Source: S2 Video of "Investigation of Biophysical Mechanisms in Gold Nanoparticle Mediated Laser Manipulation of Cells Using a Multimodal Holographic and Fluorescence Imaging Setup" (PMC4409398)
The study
The authors attach 200 nm gold nanoparticles unspecifically to cultured canine ZMTH3 cells, irradiate them with weakly focused 850 ps, 532 nm laser pulses (a method used to perforate cells for transfection), and examine cell volume, area, calcium and F-actin afterwards.

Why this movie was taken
It is part of the calcium measurements. Cells are loaded with the dye Fluo-4 (brighter when intracellular calcium rises), shown in a false-colour scale from 0 (black/blue) to 255 (yellow/white). Left panel: without EGTA; right panel: with 5 mM EGTA, which binds calcium in the medium. The panels are different fields; in the matching figure their colour calibrations differ, so raw colours should not be compared between sides. Both received 27 mJ/cm2 for 40 ms at time 0; the spot is about 80 µm wide, and its position is not marked in the frames shown. Widefield fluorescence, 5 frames per second; printed clock from -1.6 s to 34.8 s. Scale bar 50 µm.

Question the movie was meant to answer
Does Fluo-4 signal change after laser irradiation, in which cells and when, and does chelating extracellular calcium make a difference?

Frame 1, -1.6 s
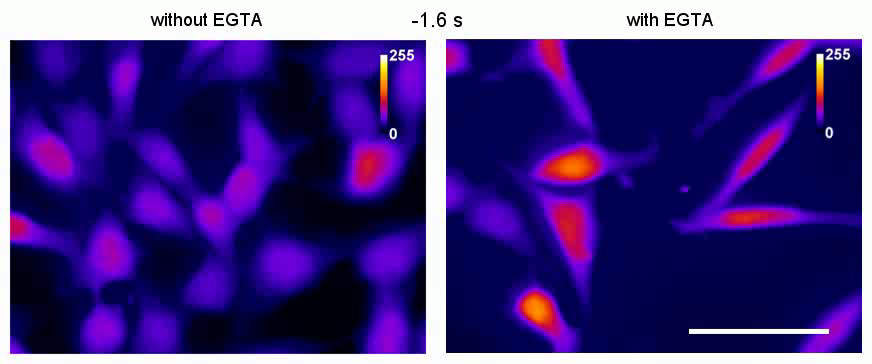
These canine ZMTH3 cells are at rest, 1.6 s before the laser pulses. Animal cells normally hold free cytosolic calcium near 100 nM against a millimolar concentration outside, because plasma-membrane pumps and exchangers expel it and SERCA loads it into the endoplasmic reticulum. That steep gradient makes calcium a quick reporter of membrane damage: a pore lets it flood in, and it can also trigger or accompany release from internal stores. The gold particles, not visible here, sit on the cells at random and should concentrate the light enough to open the membrane locally. EGTA removes most of the outside source, so a rise that survives it would point to stores, while a lost rise would point to entry.

Fluo-4 fills the cell bodies at low to moderate levels without EGTA, with one or two brighter cells. The cells with EGTA also differ from one another, most strongly in two bright somata. Fluo-4 is not ratiometric, so uneven dye loading and cell thickness probably explain much of this spread, and each cell must serve as its own baseline. The EGTA cells are sparser and more spindle-shaped; weakened calcium-dependent adhesion could contribute, but so could simple differences between fields.

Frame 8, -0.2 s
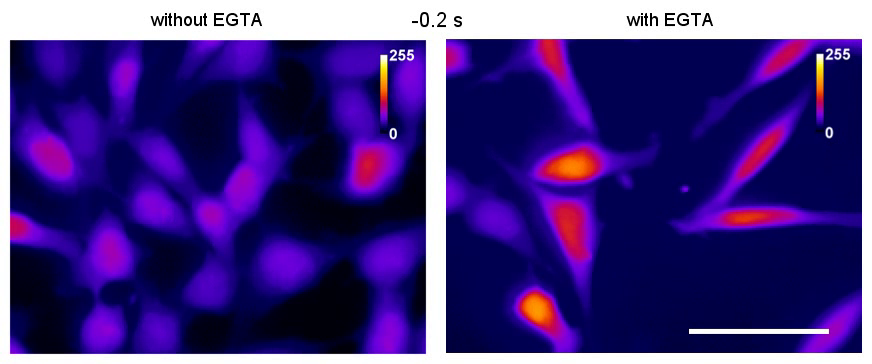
The cells without EGTA hold their calcium steady right up to the laser pulses: over these 1.4 s none of them brightens, spikes or carries a wave. At rest, leak into the cytosol is probably balanced by pumping back out and into the endoplasmic reticulum.

The cells with EGTA are less settled. Both bright somata and the spindle cells across the gap brighten by roughly 3-6%, while the dimmest cells of that field barely change. This could be a slow calcium rise already under way, for instance stores leaking in chelated medium or a response to the excitation light; a small drift of focus or lamp is not excluded, since Fluo-4 is not ratiometric.

The baseline is too short to show how long that trend would last or to exclude slow spontaneous oscillations, which in many cultured cells recur over tens of seconds. An abrupt change shared by several cells just after time 0 could still reasonably be attributed to the irradiation. A slow continuing rise in the EGTA cells could not.

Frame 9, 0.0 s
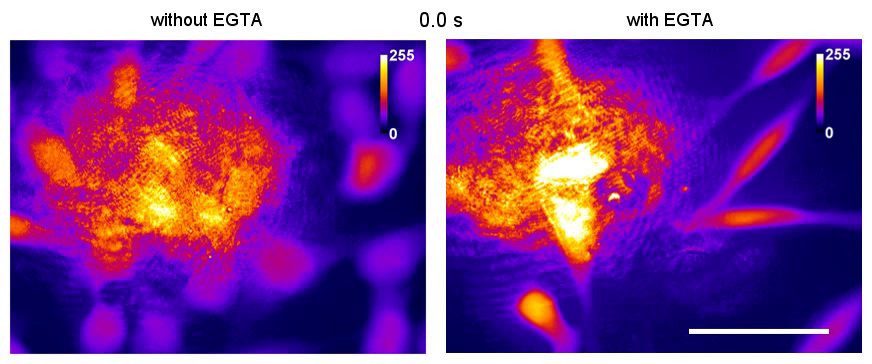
The central cells in each field are now taking the laser pulses, and this frame shows where they are hit rather than their calcium. The sudden glow covers cell-free gaps as well as cells, carries speckle and fringes, and spans roughly 85-95 µm, close to the expected 80 µm, so it is mostly laser light reaching the camera. Cells inside it look brightest, but added laser light, laser-excited Fluo-4 and a real calcium rise cannot be separated yet.

The exposed group without EGTA is the central cluster, including the elongated cell above it, the cells on its left and the right-hand neighbours. With EGTA it includes one of the two bright somata, the cell just below it, neighbours toward the near edge and the lower end of the spindle cell above the soma. The other bright soma and the spindle cells across the gap lie outside the main glow and receive at most weak stray light, so they offer a comparison, though an imperfect one because they were already brightening slightly.

In irradiated cells, gold particles are probably heating and opening nearby membrane within the 40 ms exposure, but no pore is visible. Calcium must be judged once the glow ends.

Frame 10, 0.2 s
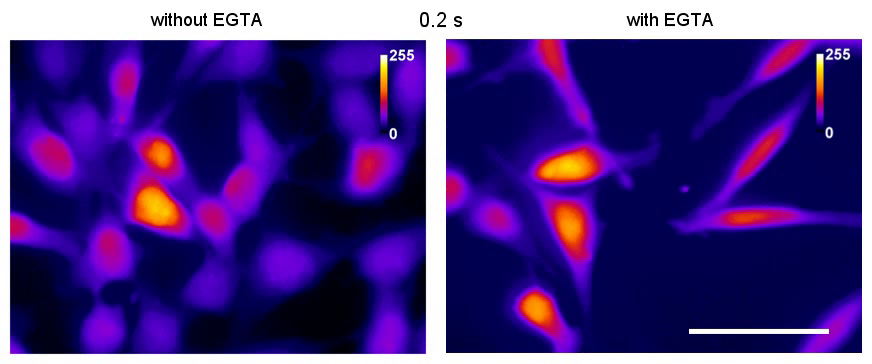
Calcium has already risen in the irradiated cells of both fields, 0.2 s after the pulses and with the laser glow gone. Without EGTA, the two adjoining central cells stand at about three times their resting Fluo-4 signal, and other cells within the spot are up by some 10-35%. With EGTA, the irradiated bright soma gains about a quarter, most strongly at the end away from its thin process. The cell just below it gains over 40% and two cells toward the near edge gain more than half. Each is brighter than it was itself at rest, so uneven dye loading cannot explain it.

Such uneven responses fit randomly placed gold opening some membranes more than others. The rise with EGTA favours internal stores, perhaps from endoplasmic reticulum damaged or triggered near the particles, although residual calcium entry is not excluded.

The cells still hold Fluo-4 within sharply bounded bodies, so any openings have not yet emptied them of dye. Cells outside the spot, including those across the gap with EGTA, show no step.

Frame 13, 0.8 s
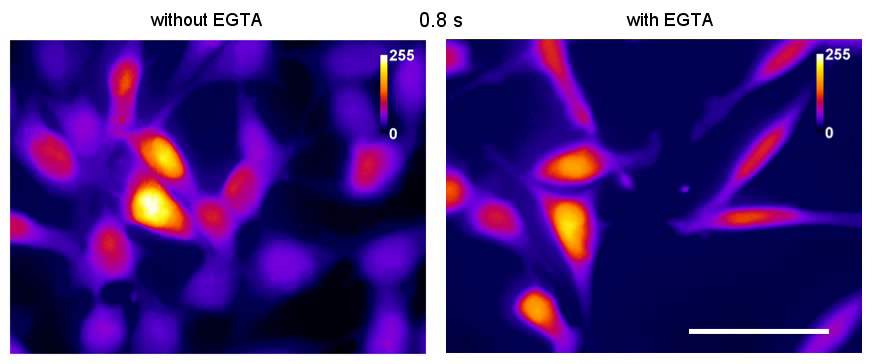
Calcium now spreads through the irradiated cells as well as rising in them. Without EGTA, the upper central cell had brightened mainly in its middle at 0.2 s; the signal has since reached its tapered end beside the small neighbour. The elongated cell above brightened first at the end facing the central pair, and the rise has travelled about 20 µm along it within a second. Both fit calcium entering or being released at one place and spreading by diffusion, possibly boosted by store release on the way. The lower central cell rises almost as one body and slows as it nears the top of the scale, while several neighbours rise weakly.

With EGTA, the cell below the irradiated bright soma rises from its middle toward its tail, two cells near the field edge keep climbing, and the spindle cell above the soma brightens first at the end facing it, which lay in the spot. Because EGTA should leave little calcium outside, internal stores probably contribute, through damaged endoplasmic reticulum or IP3-driven release.

The irradiated bright soma has already turned over after a maximum near 0.4 s. The end that brightened most is also the first to fall, which places the likely membrane damage there, with dye or calcium leaking out or EGTA leaking in. Bleaching is unlikely, since the other bright soma does not dim.

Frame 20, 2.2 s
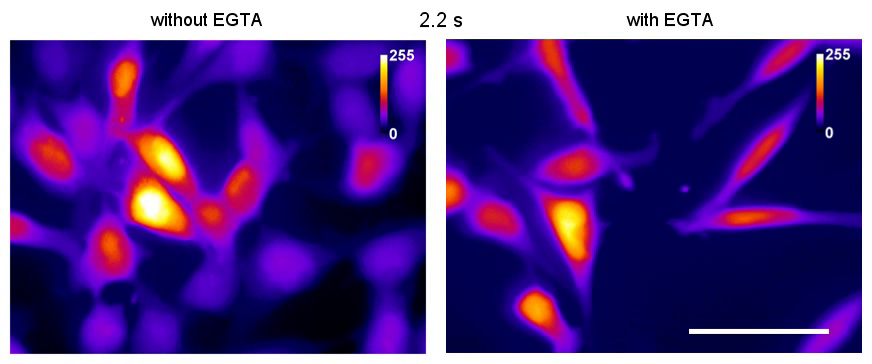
The two fields are now diverging. Without EGTA, calcium keeps accumulating in the irradiated cluster: the upper central cell brightens further, the elongated cell above and the cell below and to the left climb gradually, and the two right-hand neighbours rise more weakly. The lower central cell's core reaches the top of the scale, so any further rise there is hidden. A climb lasting seconds after a 40 ms exposure suggests that entry or store release is still outpacing the pumps, though which one is unclear.

With EGTA, the irradiated bright soma falls about a fifth below its own resting level while keeping its outline. The cell just below levels off at a high level, the two cells near the edge have just peaked, and the cells across the gap do not dim, so bleaching cannot explain the loss. A signal below rest is more than calcium clearance would normally give: the membrane has probably been opened, letting dye and calcium out or EGTA in to strip calcium from Fluo-4. In other cells, resealing depends on calcium (PMC4814109), so EGTA might prolong such leakage. The lower cell's sustained signal suggests less damage and still fits store release.

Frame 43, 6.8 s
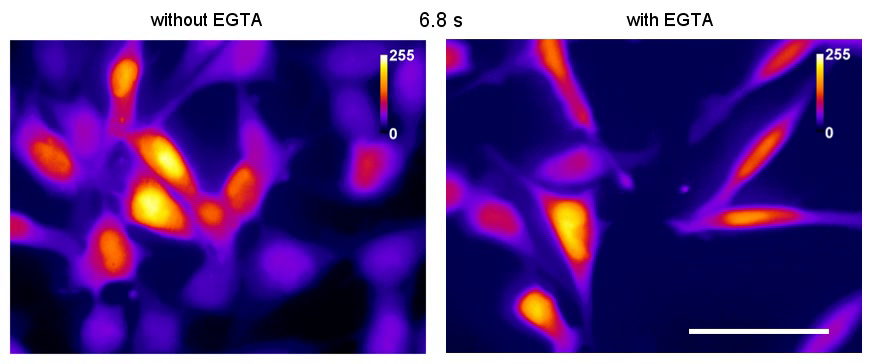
Calcium is now past its peak in the strongly hit cells without EGTA. The lower central cell drops off the top of the scale and the upper one, which peaked at about 3.6 s, begins to slip, as resealing and pumps, or possibly dye loss, overtake the supply. The elongated cell, the cell below and to the left and the right-hand neighbours still creep upward. A cell near the top of the field, outside the main spot, has started a slow rise, a first sign of spread to cells that were probably not hit.

With EGTA, the irradiated bright soma and its thin process keep fading together, quickly at first and then more slowly, consistent with continued loss through open membrane. The cell below it passes a maximum near 3 s, and the cell at the near edge falls back, by calcium clearance or leakage.

Across the gap, the diagonal and horizontal spindle cells and the other bright soma brighten by about 10-20%. Damaged cells may release a diffusible signal: in wounded MDCK cultures, ATP raises calcium in neighbours from internal stores even without external calcium (PMC5769656). But these cells rise with no step at the pulses and at much the rate they already showed beforehand, so a response to EGTA, to the excitation light or to imaging drift explains them as well.

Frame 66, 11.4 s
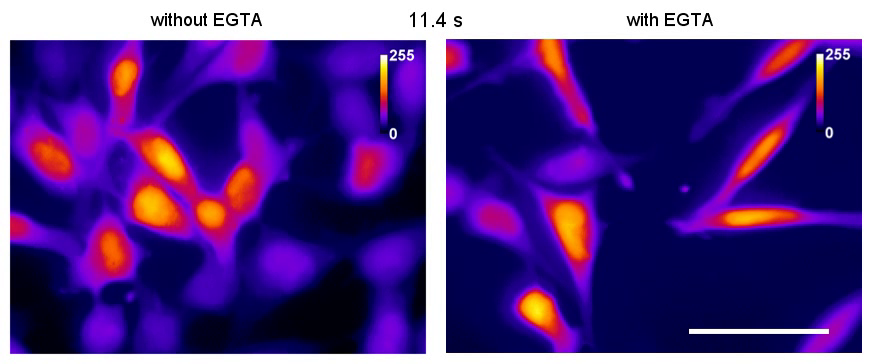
Calcium is falling in most of the irradiated cluster without EGTA, except in one small cell that gains it anew. The lower and upper central cells decline steadily, so efflux or dye loss now exceeds supply in both. The elongated cell and the cells below and to the left have also turned over, and the upper right-hand neighbour only holds its level. The small right-hand neighbour touching the central pair had risen with the others and nearly levelled off; from about 8 s it climbs a second time to approach the pair. A second rise fits a signal or calcium passed from the damaged cells, through gap junctions or released ATP, or delayed store release of its own. The cell near the top of the field also keeps rising slowly.

With EGTA, the irradiated bright soma fades only slightly further, as if little mobile or calcium-bound dye remains to lose. The cell just below it keeps declining; finite stores being pumped away, or slow leakage, could explain this. Across the gap, both spindle cells and the other bright soma continue to brighten at similar rates. Rising in chelated medium favours store release in these cells, but what triggers it remains open because the rise began before the pulses.

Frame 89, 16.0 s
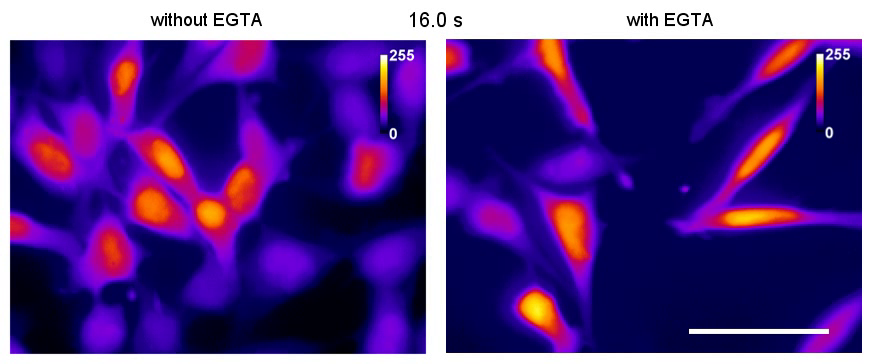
The hardest-hit cells without EGTA are recovering, or still losing dye, while calcium goes on rising slowly outside the spot. The lower central cell dims steadily and the upper one follows with a lag, both without oscillation. The small neighbour touching them reaches its second peak near 15 s and is now the brightest of the three, so bleaching cannot explain their fall. Pumping out of the cell and into the endoplasmic reticulum after resealing would fit, as would slow Fluo-4 leakage. A drop below the resting signal would point to dye loss. The cell near the top of the field nears its maximum, and a dim cell at the far right begins to edge upward.

With EGTA, the cell below the emptied irradiated soma also keeps declining, though more gently than that soma did. Across the gap, the diagonal and horizontal spindle cells are still brightening but more slowly, and the other bright soma reaches its maximum at about 15 s. Release and removal are therefore coming into balance there, and clearance has barely begun.

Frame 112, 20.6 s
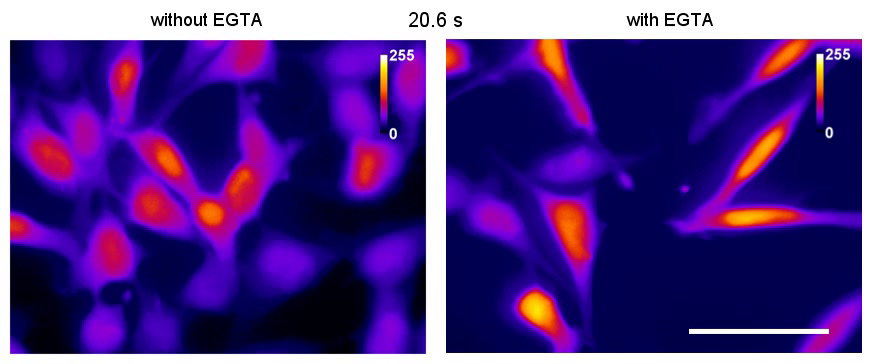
The irradiated cells without EGTA are clearing calcium while a separate, slow response gets under way at the far right. The small neighbour touching the central pair has left its peak and now falls about as fast as the pair; the elongated cell above, the cell below and to the left and the right-hand neighbour slip more weakly. Each bright core, probably the nucleus and thickest cytoplasm, fades without a wave or a second spike, as expected if PMCA and SERCA pumps outpace a dwindling supply. Continued dye leakage remains possible in the hardest-hit cells, but field-wide bleaching is an unlikely main cause, since dim cells at the lower edge hold their level.

The dim cell just above the isolated far-right cell brightens by about a third and its far-right neighbour by about a fifth. Starting some 15 s after the pulses and well outside the spot, they are unlikely to be responding to pores of their own; a delayed signal from the damaged cells or spontaneous activity would fit.

With EGTA, the cell below the emptied soma keeps declining, while that soma barely changes. The horizontal spindle cell and the other bright soma have passed their maxima, the diagonal one is at its maximum, and the spindle cell beyond it still rises. Clearance is only just overtaking release in these cells.

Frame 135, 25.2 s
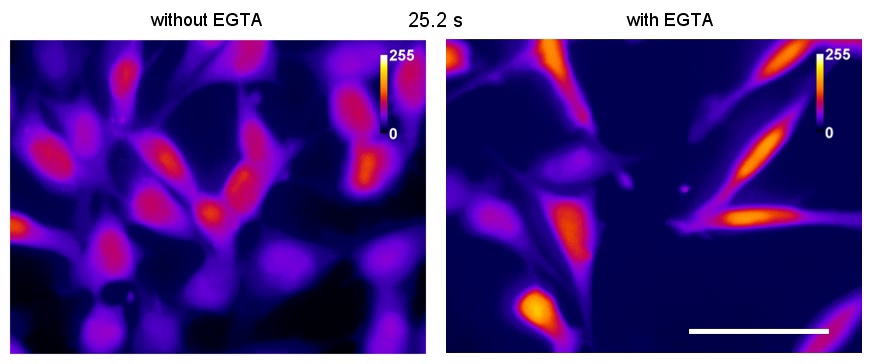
The late calcium response at the far right without EGTA now reaches its steepest phase, even as the irradiated cluster keeps clearing. The dim cell just above the isolated far-right cell brightens by half over 4.6 s across its whole soma, its far-right neighbour rises more weakly, and the isolated cell itself creeps up.

These cells lie well outside the probable spot, roughly 70-95 µm from its centre, and their late start makes pores of their own an unlikely cause. ATP from damaged cells, perhaps relayed between cells, could trigger store release; but free diffusion over this distance should take only several seconds, so a spontaneous oscillation is also plausible. The weaker rises next door could reflect coupling between them.

The two central cells and their small neighbour keep falling smoothly, still consistent with pumping or dye loss. With EGTA, the cell below the emptied soma declines further, and both spindle cells and the other bright soma now fall as well, so clearance outpaces release on both sides of the gap. Two cells at the far corners of that field still brighten slowly, as they have for many seconds, which speaks for a process not confined to the irradiated group.

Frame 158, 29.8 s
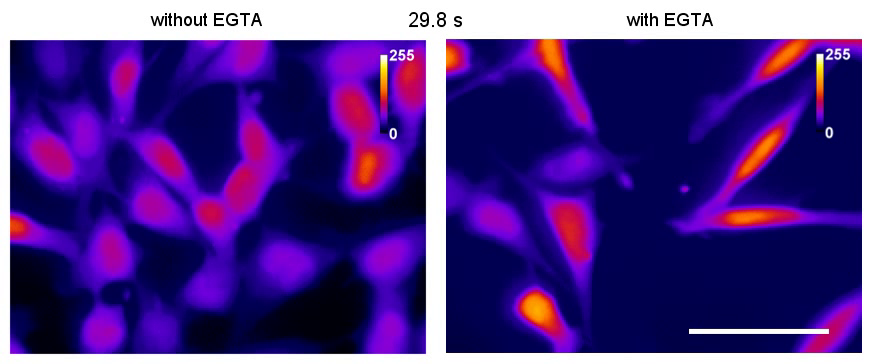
Calcium clearance now dominates the irradiated cluster without EGTA. The central cells, their touching neighbour and the cells below and to the left all dim smoothly over these 4.6 s, with no second spike. The gradual decline, with cell outlines preserved, fits pumps outpacing a dwindling supply, although dye loss could still contribute. Dim cells along the lower edge keep their level, so bleaching across the field is small.

The late responder at the far right peaks near 28 s, so its release and removal are about balanced. Its far-right neighbour and the isolated cell still gain a little, and farther down the same edge another dim cell brightens by some 15%. That hints at slow relay among distant cells, but independent spontaneous activity remains possible.

With EGTA, the cell below the emptied soma fades further and both spindle cells and the other bright soma decline clearly, as expected if finite stores are no longer sustaining their signal. The emptied soma barely changes and shows no recovery, consistent with lost dye.

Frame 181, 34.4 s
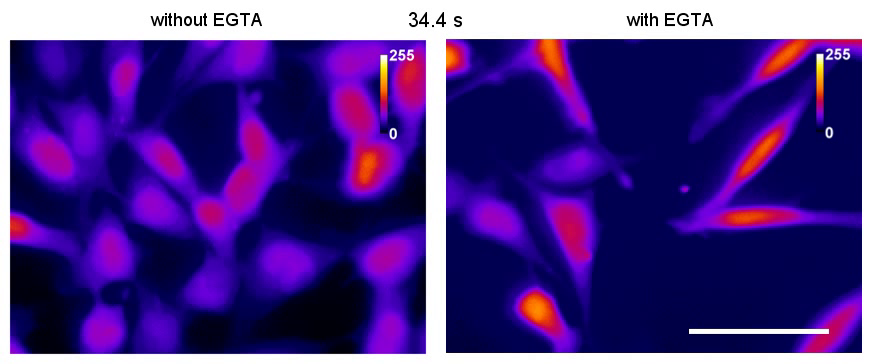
The responding cells end the recording still winding down, with decay now slow and no second spike. Without EGTA, the central pair, their small neighbour and the elongated cell above lose a little more Fluo-4 signal, smoothly and with outlines intact, as pumps probably restore low calcium against a shrinking supply. The lower central cell is close to its resting level, while the upper one is still clearly above it. The late responder at the far right has also begun to fall, about 10% from its peak. The cell farther down that edge keeps rising, now about half above rest, the latest cell to respond; one cell is too little to establish a relay.

With EGTA, the cell below the emptied soma drops slightly below its resting level, so some dye loss or bleaching accompanies calcium removal there. Both spindle cells and the other bright soma keep declining, consistent with store calcium being used up or cleared. The emptied soma does not recover, staying near a third of its resting signal, which still favours dye loss.

EGTA did not abolish the rises in irradiated cells, so internal release probably contributes. The slow rises across the gap cannot be credited to the pulses with confidence, having begun beforehand, and without matched calibration the movie cannot say how much calcium entry adds.

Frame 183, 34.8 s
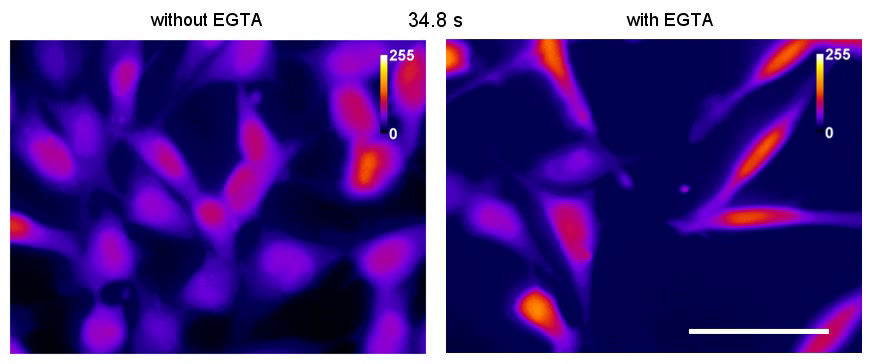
Over these last 0.4 s no cell in either field changes its Fluo-4 signal beyond flicker, so whatever is removing calcium or dye now works over seconds to tens of seconds. Without EGTA, the central pair, their small neighbour and the elongated cell hold their reduced levels. The isolated far-right cell and the late responder above it also stay steady, with no new spike or wave. With EGTA, the cell below the emptied soma and both spindle cells are equally steady, and the emptied soma stays dim with its outline intact.

The recording therefore ends during slow recovery, before a stable endpoint can be established. A low final signal does not by itself prove that pumps have restored resting calcium, because lost dye would look the same. Nor can this brief interval show whether membranes have resealed, stores have refilled or the emptied cell is still viable.

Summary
At rest, pumps and stores keep cytosolic calcium low. Fluo-4 was steady without EGTA from -1.6 to -0.2 s, but the brighter EGTA cells were already gaining about 3-6%. The gold-loaded cells took the pulses at 0.0 s, when laser light hid their calcium. By 0.2 s the two central cells without EGTA had about tripled their signal, and the irradiated bright soma, the cell below it and two edge cells with EGTA had also risen. In several cells the rise then travelled from one region to the far end within about a second.

Without EGTA, the central pair peaked at 2-4 s and most neighbours by 8 s; a small touching neighbour rose a second time, to about 15 s. The cluster then dimmed toward rest, not fully in the upper central cell. Cells outside the spot rose slowly: one near the top from about 3 s, far-right cells from about 15 s. With EGTA, the bright soma peaked near 0.4 s, was below rest by 2.2 s and never recovered, probably through dye loss. The cell below peaked near 3 s and ended slightly below rest. Cells across the gap brightened until about 15-20 s, then declined. Pumping probably drove most recovery, with some dye loss or slight bleaching.

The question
Partly answered. Fluo-4 clearly changes after irradiation: compare -0.2 with 0.2 s for abrupt rises in cells within the laser glow, and 11.4 with 25.2 s for late rises at the far right without EGTA. Chelation did not abolish the abrupt rises, which favours store release but does not exclude residual entry. Distant EGTA cells also brightened, but with no step at the pulses and at much their earlier rate, so that rise is weak evidence for a response to irradiation. The clearest difference is the lasting loss from one EGTA soma (0.2 to 11.4 s), but one cell cannot establish an EGTA effect. Different fields, cell densities and calibrations, and no unirradiated control, prevent comparing how much calcium entry contributes.

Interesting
First, one EGTA soma rose, then emptied while keeping its outline, the loss starting at the end that had brightened most. Failed calcium-dependent resealing could explain this; dye loss is fairly likely, but the EGTA link is speculative. Propidium iodide, a calcium-insensitive dye and calcium restored at set delays, over many cells, would test it.

Second, cells across a cell-free gap brightened with EGTA. In wounded MDCK cultures, neighbours raise calcium from stores without external calcium, and for longer than with it, through released ATP (PMC5769656). That is plausible here with low to moderate confidence, because the rise began before the pulses; EGTA itself, excitation light or imaging drift could do the same. A longer baseline, unirradiated EGTA fields, apyrase, P2Y blockers and thapsigargin would separate these.

Third, far-right cells without EGTA, flat until then, responded from about 15 s, and a lower one only after about 25 s. Slow relay or spontaneous activity could explain this, with low confidence. Longer unirradiated recordings and gap-junction blockers would test both.

